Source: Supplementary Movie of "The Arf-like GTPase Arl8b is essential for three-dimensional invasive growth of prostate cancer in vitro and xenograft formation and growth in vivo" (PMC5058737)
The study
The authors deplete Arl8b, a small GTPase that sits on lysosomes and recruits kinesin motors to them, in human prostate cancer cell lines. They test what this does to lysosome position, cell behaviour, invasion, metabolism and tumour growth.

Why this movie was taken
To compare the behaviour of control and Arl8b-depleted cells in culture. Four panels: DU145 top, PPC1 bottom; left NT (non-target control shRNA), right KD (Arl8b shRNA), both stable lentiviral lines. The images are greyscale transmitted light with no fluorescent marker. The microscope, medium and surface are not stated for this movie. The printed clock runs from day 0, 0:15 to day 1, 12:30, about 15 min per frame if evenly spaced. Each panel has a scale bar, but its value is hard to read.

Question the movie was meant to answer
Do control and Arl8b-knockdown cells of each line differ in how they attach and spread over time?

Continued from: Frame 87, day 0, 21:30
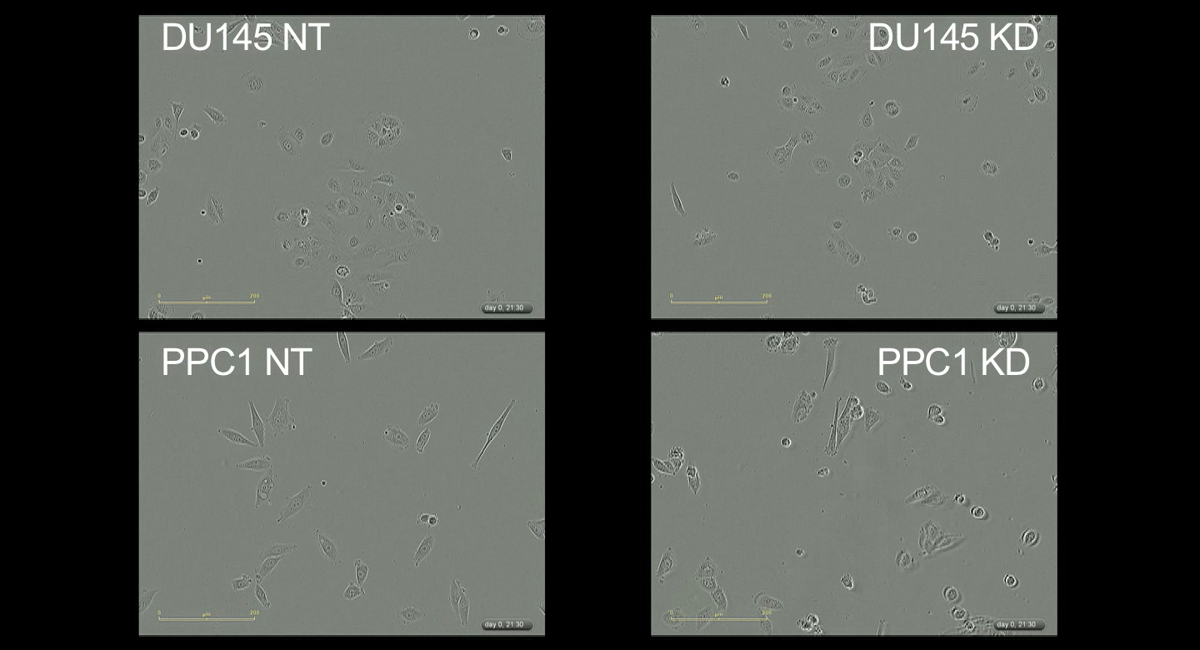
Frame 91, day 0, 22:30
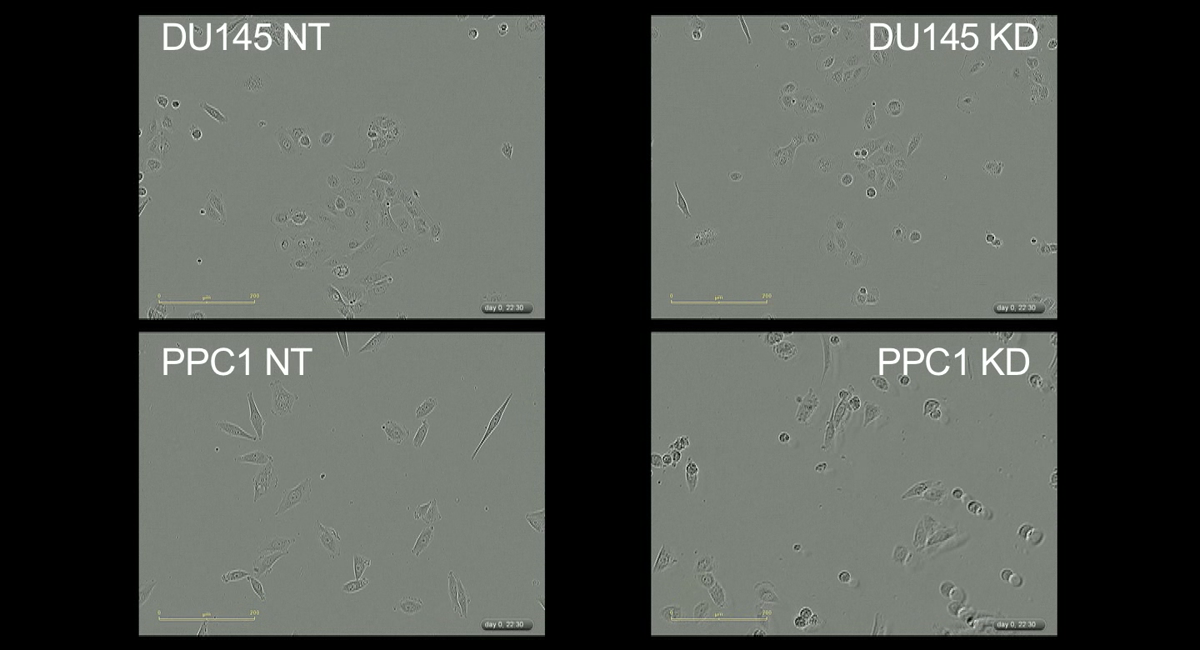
Cells of both genotypes can rebuild spread shapes quickly after rounding, which fits a defect in initial or sustained grip better than one in the protrusion machinery itself. In PPC1 controls, the recent doublet turns angular by 21:45 and forms a broad, fan-like pair by 22:30. The bottom DU145 knockdown cluster likewise changes from a beaded, contorted body at 21:45 to two compact cells at 22:00 and a thin skirt around flattening cells by 22:30. Retained matrix contacts or deposited matrix probably speed such recovery.

PPC1 knockdown cells mostly keep the shapes they had. Beside the round pair in the upper group, the narrow spindle appears to keep a thin upper process. The left-edge group switches between tapered and beaded outlines from one time point to the next, so grip there may be changeable, but its beading at 22:30 coincides with blurred focus and is weak evidence of retraction. Round cells toward the right do not spread. In the DU145 knockdown central patch, one cell rounds smoothly at its lower edge by 22:15, perhaps entering mitosis.

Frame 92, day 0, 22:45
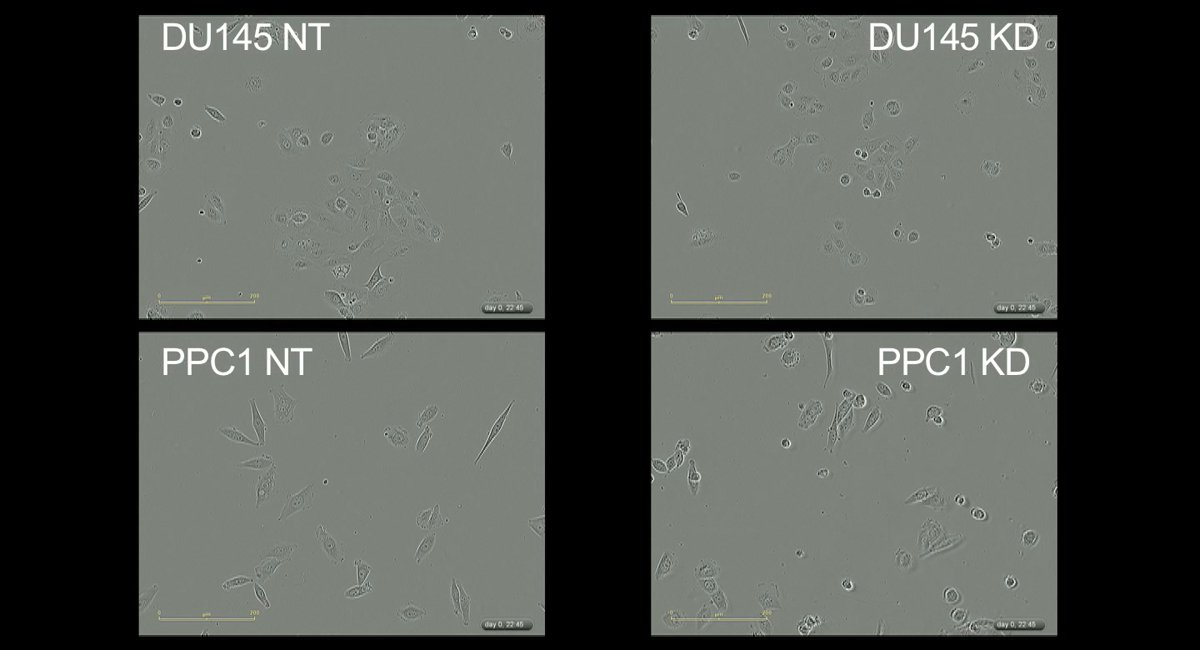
Another Arl8b-depleted DU145 cell completes division: the round cell at the lower edge of the central patch becomes two small, touching round cells within 15 minutes. This supports the suspected mitotic entry, with anaphase and cytokinesis falling in this interval, and adds to the evidence that depletion does not block mitosis.

Sharper focus shows that the left-edge PPC1 knockdown group consists of joined, lens-shaped and tapered cells, and that the upper spindle still has a fine extension, so these cells have kept their grip. The triangular cell beside the upper group narrows into a spindle, probably as one protrusive front gives way to a two-ended axis. Isolated round cells toward the right remain round even in focus, so uneven spreading persists.

In DU145 controls, a stretched cell below the main patch becomes compact and angular with thin arms, probably contracting against remaining adhesions or beginning to round. PPC1 controls change little.

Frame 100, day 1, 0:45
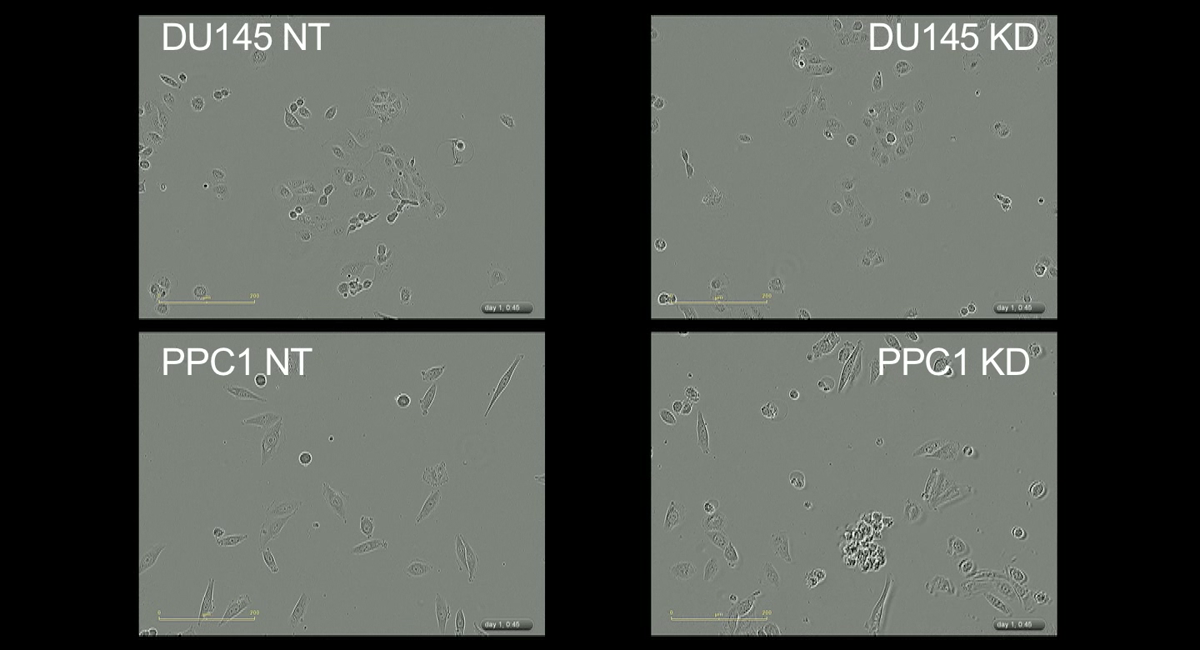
Both genotypes are passing through mitosis and regaining grip, and Arl8b-depleted DU145 cells can respread quickly afterwards. The isolated knockdown spindle at far left rounds by 23:00, becomes a doublet by 23:30, and its daughters taper into a joined pair by about 0:00. The earlier daughters in the central patch also flatten within roughly an hour. This strengthens the view that depletion mainly slows first attachment.

In DU145 controls, the stretched cell below the patch rounds by 23:00 and is a doublet by 23:30, favouring mitosis over simple retraction. Several patch cells then round or pair, while three PPC1 controls become smooth spheres in place by 0:30, probably entering mitosis.

A large aggregate of round PPC1 knockdown cells appears between 0:30 and 0:45, as all four fields shift. Too fast for local assembly, it probably drifted in, showing that some depleted cells cohere without anchoring, or are dying. The shift also exposes spread knockdown cells nearby, so field choice affects comparison.

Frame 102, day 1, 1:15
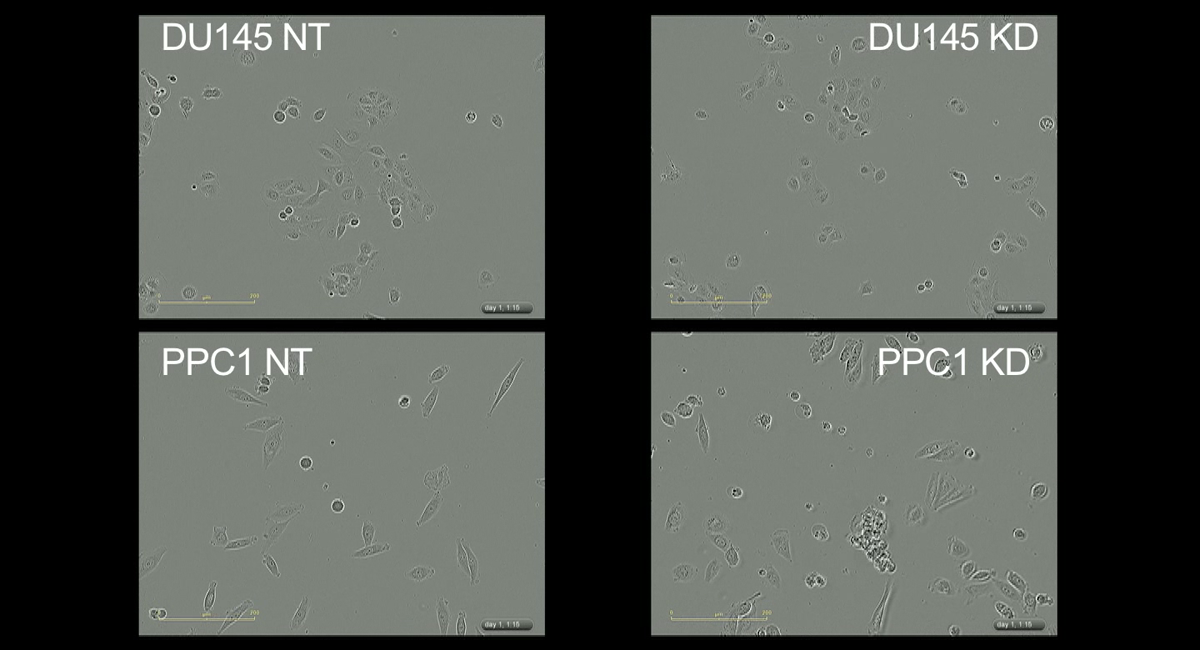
Arl8b-depleted PPC1 cells now show two fates: anchored cells that hold their shape, and loose round ones that may be dying. The aggregate stays near its arrival site but rearranges from a compact mass into a ragged column, so its cells probably cohere around a weak tether. Small granular bodies, several inside thin, clear envelopes, change place between time points. Ballooned membrane on dying cells is a likely explanation, making reduced viability a stronger confounder. The fan-shaped group toward the right persists, whereas the long spindle near the top shortens beside its neighbour, probably through contraction. One similar body with a clear envelope also drifts past the DU145 controls, so loose debris is not confined to depletion.

Mitosis continues in PPC1 controls: the upper-left sphere becomes a doublet by 1:00, and an angular central cell retracts to a tailed body, then a smooth sphere by 1:15, fitting mitotic entry. In DU145 controls, contorted cells along the patch edge become separate round bodies by 1:00, probably finishing division. The round knockdown cell in the DU145 central patch splits into two ragged bodies by 1:00, fitting anaphase and cytokinesis.

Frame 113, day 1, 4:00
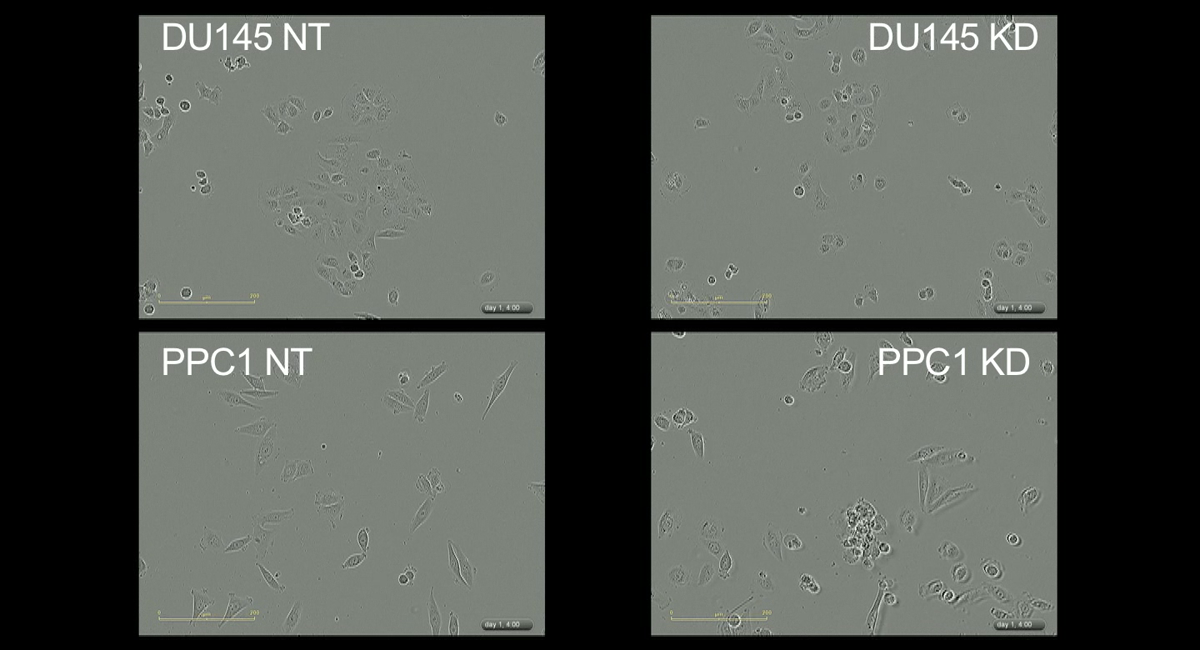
Cells that already hold the substrate go through mitosis and regain their grip within about an hour, in controls and in depleted DU145 alike. The three PPC1 control spheres present at 1:15 are all doublets by 1:45 and flatten within roughly the next hour, confirming the suspected mitotic entry. An oval control lower down then rounds by 3:30 and is a doublet by 3:45. In DU145 knockdown, an angular cell near the bottom rounds by 1:30, is doubled by 2:00 and has begun respreading by 2:45, again placing the defect in first attachment.

PPC1 knockdown remains split. The fan-shaped group splays apart as one member lengthens into an upright spindle, so anchored depleted cells still polarise. Several isolated round cells in the upper half vanish by about 2:15 without flattening, probably drifting away unattached. The aggregate keeps reshaping in place, and a lobed round cluster beside it does not spread, fitting weak grip or dying cells.

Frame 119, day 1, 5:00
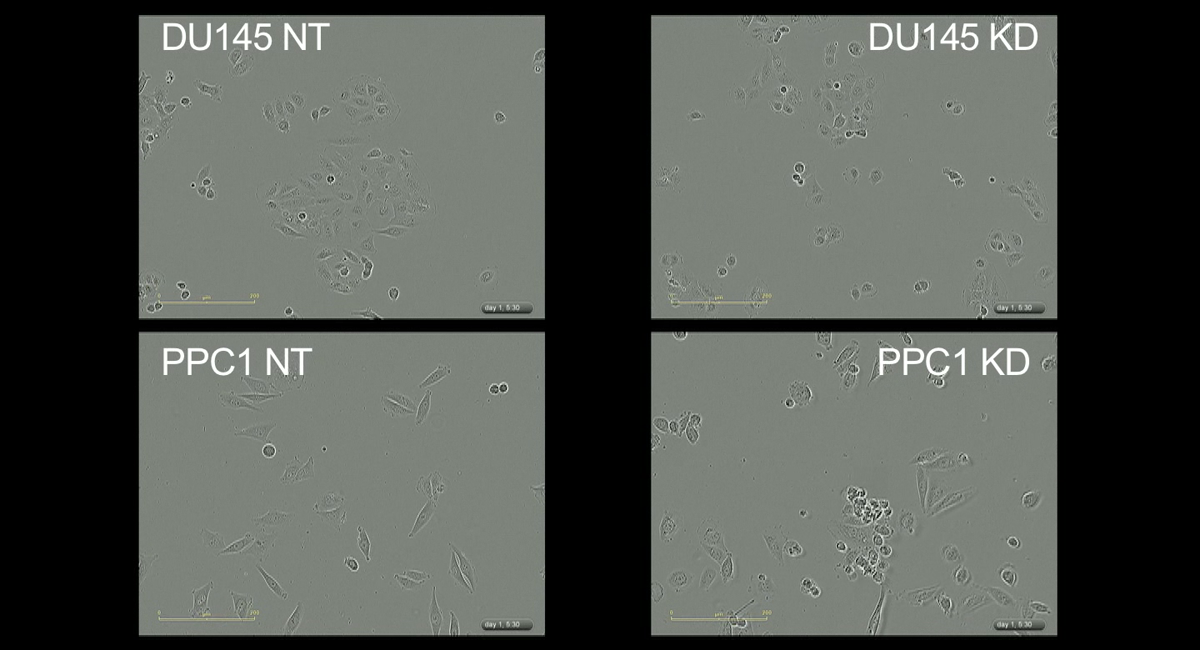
By 5:30 on the printed clock, PPC1 controls are still switching quickly between firm anchorage and mitotic rounding. The long spindle at upper right is still stretched at 4:30, a smooth sphere by 4:45 and a doublet by 5:30, so it probably dismantles most adhesions within one frame and divides within the hour. A second control rounds at upper left by 5:15, probably entering mitosis, while the doublet from 4:00 respreads into a flat pair. In DU145 knockdown, a round cell near the centre becomes a doublet, again fitting division.

The PPC1 knockdown aggregate stretches and then opens into two lobes, exposing a broad, flat cell between them from about 5:00. This anchored cell is probably the tether I inferred, with round cells clinging to it rather than to the substrate. The left-edge cluster loosens into tapered cells by 5:00, then partly regathers, so grip there remains unstable, whereas the fan-shaped group holds.

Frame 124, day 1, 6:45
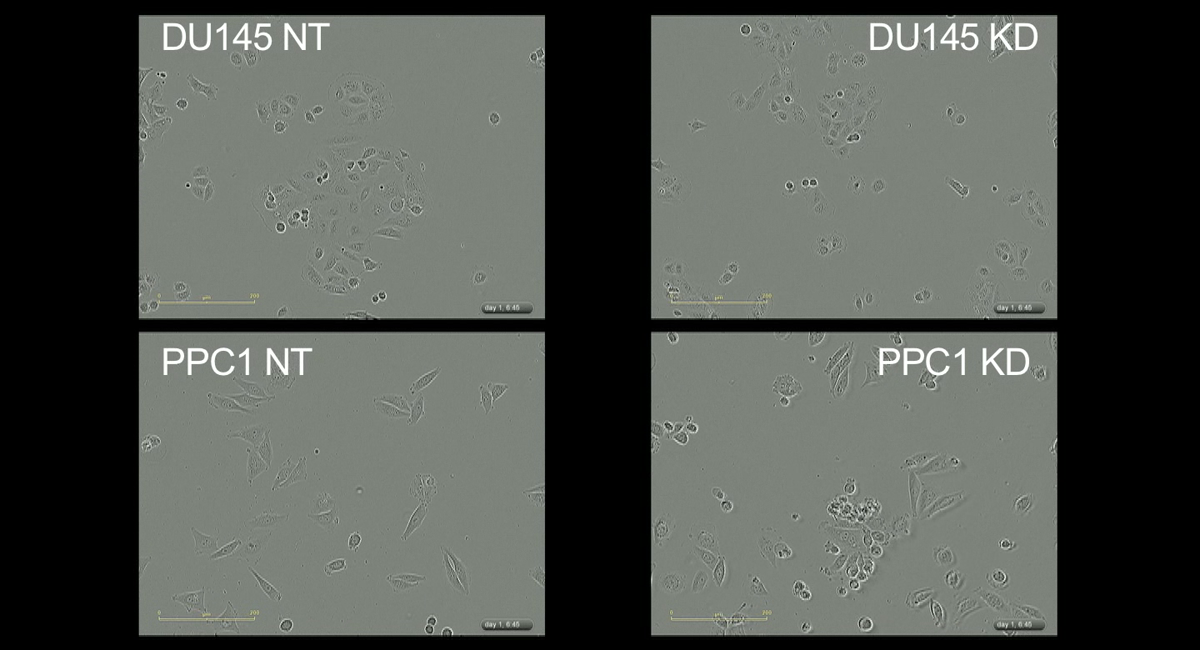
PPC1 controls are now completing the mitoses begun earlier and regaining grip quickly. The upper-left sphere is a doublet by 5:45, and its daughters are flat and angular by about 6:15. The upper-right doublet tapers into a spread pair over the same hour. Two spindles at the lower edge are round by about 6:15 and one is a doublet by 6:45, fitting mitosis. The DU145 control patch also gains round cells and doublets, and one cell beside a depleted DU145 doublet rounds by 5:30 and becomes two by 6:00, probably by division.

In PPC1 knockdown, the long spindle at the lower edge holds until 6:00, shortens by 6:15 and ends as a smooth sphere. Mitotic entry is likely, though retraction is possible. The upper group elongates, but the left-edge cluster contracts into beads again, so grip still varies between cells. A round pair, probably shed from the aggregate, moves over 100 µm in 15 minutes, farther than crawling allows; clinging to neighbours therefore does not secure these cells to the substrate. Where the flat cells lie between the lobes, by contrast, a few members begin to taper against the surface.

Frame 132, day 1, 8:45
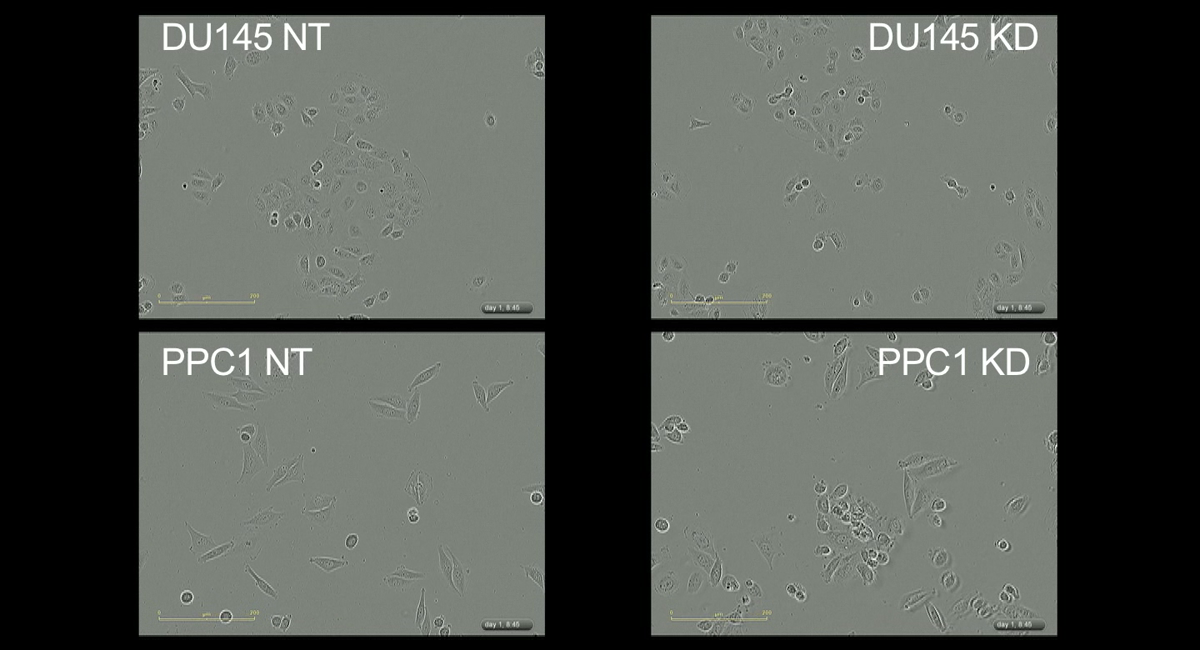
Mitosis keeps releasing and rebuilding anchorage in both genotypes, including depleted PPC1. In PPC1 controls, the spindle below the right-of-centre cell becomes a sphere by about 7:45 and a doublet by 8:45, a cell at upper left rounds by 7:30 and divides by 8:45, and cells at lower left and the right edge round. A large round cell also drifts through this control field at 7:00–7:15, so loose cells are not exclusive to depletion. In DU145 knockdown, a smooth round cell at lower left splits into two between 8:30 and 8:45. A rod-shaped cell toward the right becomes a dumbbell, through late cytokinesis or contraction. A broad, fringed PPC1 knockdown cell at the left edge becomes a smooth sphere by 8:30, and one fan-group member rounds by 8:45; both are mitotic candidates.

The PPC1 knockdown aggregate loosens, and part of it now spreads. In its lower lobe a spindle and a broad, flat, granular cell are plain by 7:15, while its upper part stays round, so it contains anchoring cells as well as loose ones. The drifting pair moves toward the left-edge cluster, then is lost from view. A round cell also leaves a flat neighbour, which remains broad and angular. Many DU145 control patch cells flatten again.

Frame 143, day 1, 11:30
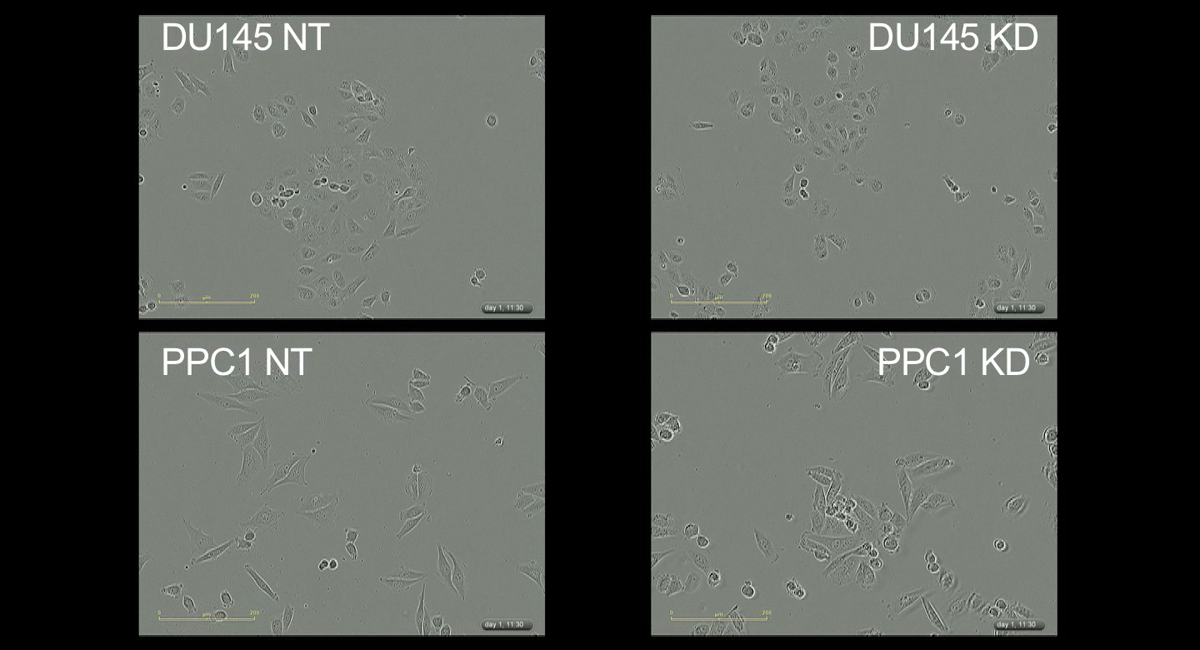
Arl8b-depleted PPC1 cells that already hold the substrate can divide and regain grip quickly, like controls. The rounded fan-group member is a doublet by about 9:45 and broad and angular by 10:00, while the left-edge sphere doubles by 9:00 and flattens by 9:45. Both mitotic candidates are therefore confirmed, strengthening the case for a defect in first attachment rather than respreading. A third depleted cell, a spindle at lower left, rounds by 9:30 and is a doublet by 10:00. Daughters probably reuse retained contacts: in other cells they respread along retraction fibres into their mother's footprint [PMC7614879].

From about 9:15, spreading extends to the upper margin of the PPC1 knockdown aggregate, where round cells lengthen and flatten into a rim while the granular core stays compact. The edge contains viable, anchoring cells, although the core may still be dying.

PPC1 controls at upper right round by 9:45, divide and begin respreading by 11:30. The DU145 knockdown dumbbell instead branches by 9:15, then contracts into a ragged cluster, making simple late cytokinesis less likely. The depleted DU145 central patch stays largely flat.

